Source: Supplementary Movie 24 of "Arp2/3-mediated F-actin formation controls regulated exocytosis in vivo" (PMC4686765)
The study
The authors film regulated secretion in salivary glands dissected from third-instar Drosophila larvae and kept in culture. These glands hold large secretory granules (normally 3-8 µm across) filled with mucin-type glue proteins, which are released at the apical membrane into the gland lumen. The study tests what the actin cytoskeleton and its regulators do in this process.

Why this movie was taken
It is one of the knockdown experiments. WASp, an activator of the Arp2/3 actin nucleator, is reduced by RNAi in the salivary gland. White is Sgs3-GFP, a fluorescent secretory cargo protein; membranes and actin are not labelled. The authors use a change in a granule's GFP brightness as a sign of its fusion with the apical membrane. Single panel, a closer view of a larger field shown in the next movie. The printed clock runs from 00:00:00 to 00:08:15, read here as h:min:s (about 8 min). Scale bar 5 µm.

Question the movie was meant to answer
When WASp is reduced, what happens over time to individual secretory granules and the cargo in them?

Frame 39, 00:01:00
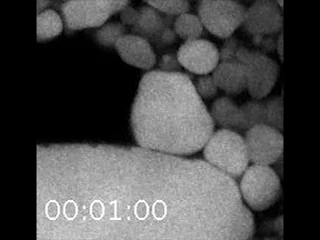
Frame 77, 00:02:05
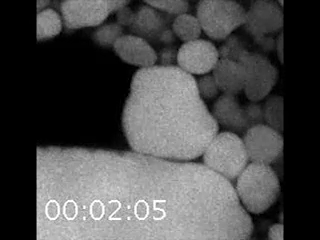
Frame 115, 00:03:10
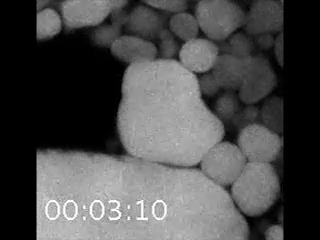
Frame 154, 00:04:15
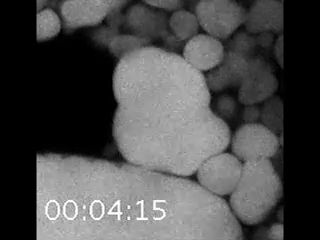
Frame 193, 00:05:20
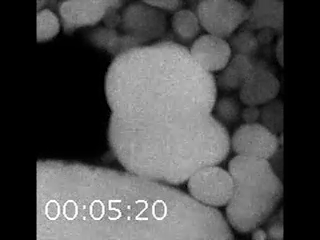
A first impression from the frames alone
Reciprocal brightness step between two touching granules, suggesting compound fusion through a narrow pore. Seen: within the same 5 s near 02:45 the set-back granule gains about a quarter in brightness and the wedged granule loses about a seventh. The two outlines stay separate, and the wedged granule partly recovers in about 25 s. Known: acid quenches Sgs3-GFP in mature glue granules. Inference: acid briefly enters the already fused granule as the newcomer is neutralised, so the dip would report which granule is the fusion partner. Cargo exchange or two coincident events remain possible.

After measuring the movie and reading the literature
Two touching granules abruptly share their brightness
In one fly salivary gland with reduced WASp, a bright secretory granule dims in the same five seconds as the dimmer granule touching it brightens, so that they nearly match; this suggests, without proving, that the two opened into each other.

One event, in one WASp RNAi recording, is the basis of this report. The test that would make it a WASp effect came out against: an automatic count of brightening granules with a dimming, brighter neighbour gives 2 of 35 in WASp RNAi and 21 of 310 in the control film. That filter admits movement and the sampling differed, but it gives no support for enrichment. Tests of pore and acidity cannot be run, as no membrane or pH-insensitive cargo is labelled.

What is seen is clear. Within 5 s the wedged granule falls from 156 to 130 and the touching set-back granule rises from 102 to 127. Each is by far the largest step in its trace. Two other granules or compartments nearby, a top granule and the lumen stay level, and the separately encoded wide view agrees at the same printed time. It is not gain, focus or compression. The wedged granule's edge was already moving, and small volume changes were not measurable.

The likeliest reading, about 70% for this event, is that the two granules opened into each other. A nearby granule that nearly doubled in brightness left both unchanged, so a brightening does not always bring a partner dip. One Arp2 RNAi pair behaves similarly: 57 rises and 94 falls until both stay near 78, while a third neighbour remains about 95-96. Yet that film's pair count did not exceed its time-shifted maximum, and latrunculin, where compound fusion is known, gave no clean pair. Coincidence of two events remains about 20%.

What passed between the granules is untested. Acid dims Sgs3-GFP, and change throughout both granules within 5 s favours small ions, compared with a brightness gradient lasting over 110 s at another apparent opening, which may be overlap. Matched gain and loss, and the slow lasting equality in Arp2, fit cargo sharing. The wedged granule's partial recovery may continue its earlier slow rise. Its prior fusion with the lumen is inferred.

The paper says WASp RNAi granules gave no evidence of compound fusion. Figure 5c shows this region at 75 s spacing without marking the exchange; Supplementary Figure 6 shows the wide view and granule size, not paired brightness. Since intensity change was its sign of apical fusion, a pair like this could be miscounted. Compound exocytosis is known in this gland after BAR-protein knockdown and with actin drugs. What remains new is one probable connection, against a stated negative. A pH-insensitive cargo tag with a membrane marker, and a blinded count in controls, would settle cause and frequency.

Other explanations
(1) Cargo exchange through the same pore: about 30% overall; matched gain and loss for it, uniform completion within 5 s against. (2) Two coincident events (S fuses with the apical membrane; W changes separately): about 20%. For: S ends near L's solitary post-brightening level (115-125), W and S later diverge (138 vs 122), W's edge was moving, automatic pairs are as common in control. Against: each trace's largest step in one interval; Arp2 repeat. (3) Connection through a shared out-of-plane compartment, not W-S directly: about 6%; one optical plane cannot exclude it. (4) Local focus or movement: about 3%; outlines hold and neighbours are steady. (5) Display or codec: about 1%; both encodings agree.

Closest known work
Nearest: PMC10501449 (passages opened): compound exocytosis in this gland after BAR-protein knockdowns (SNX1, SNX6, CenB1A, Synd), rare in wild type. Same kind of event; differs in genes, and no reciprocal brightness readout in the passages read. PMC4686765 (source, passages opened): compound fusion with actin drugs, denied for WASp RNAi. PMC9813115 (passages opened): Sgs3-GFP is quenched as glue granules acidify; the premise, not the exchange. PMC11795275 (passages opened): tPA-GFP as probe for compound exocytosis in beta cells. PMC5681557 (search abstract only, not opened): Rab5/SNAP23 granule-granule fusion in mast cells. Left as new: one paired step in WASp RNAi, against a stated negative, with one similar case in Arp2 RNAi. The literature search was limited to 5 queries of open papers.

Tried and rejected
Codec, splice, gain and global focus: rejected. Swelling: no step in extent, but areas leaked or were noisy. Step correlation outside the event -0.02. Loose pair searches dominated by motion and focus jumps; first search returned nothing. Stricter search: convergent pairs/shifted maximum WASp 2/1, Arp3 8/2, Arp2 2/2, latrunculin 2/2; displayed Arp3 and latrunculin candidates looked like motion or abrupt shape change. Latrunculin, where compound fusion is known, gave no clean pair, so a null from this detector is weak evidence of absence. Census with control: no excess in any knockdown clearly tied to the effect (Arp3 12%, others and control about 6-7%); the filter is not specific, and thumbnails were too small to judge each. Sampling: alternate movie frames kept, so wide-view search bins are about 10 s; control was about 5 s, making the census comparison uneven. The Arp2 bright granule has another single step of similar size (about 6 units), so that case rests on the sustained change.

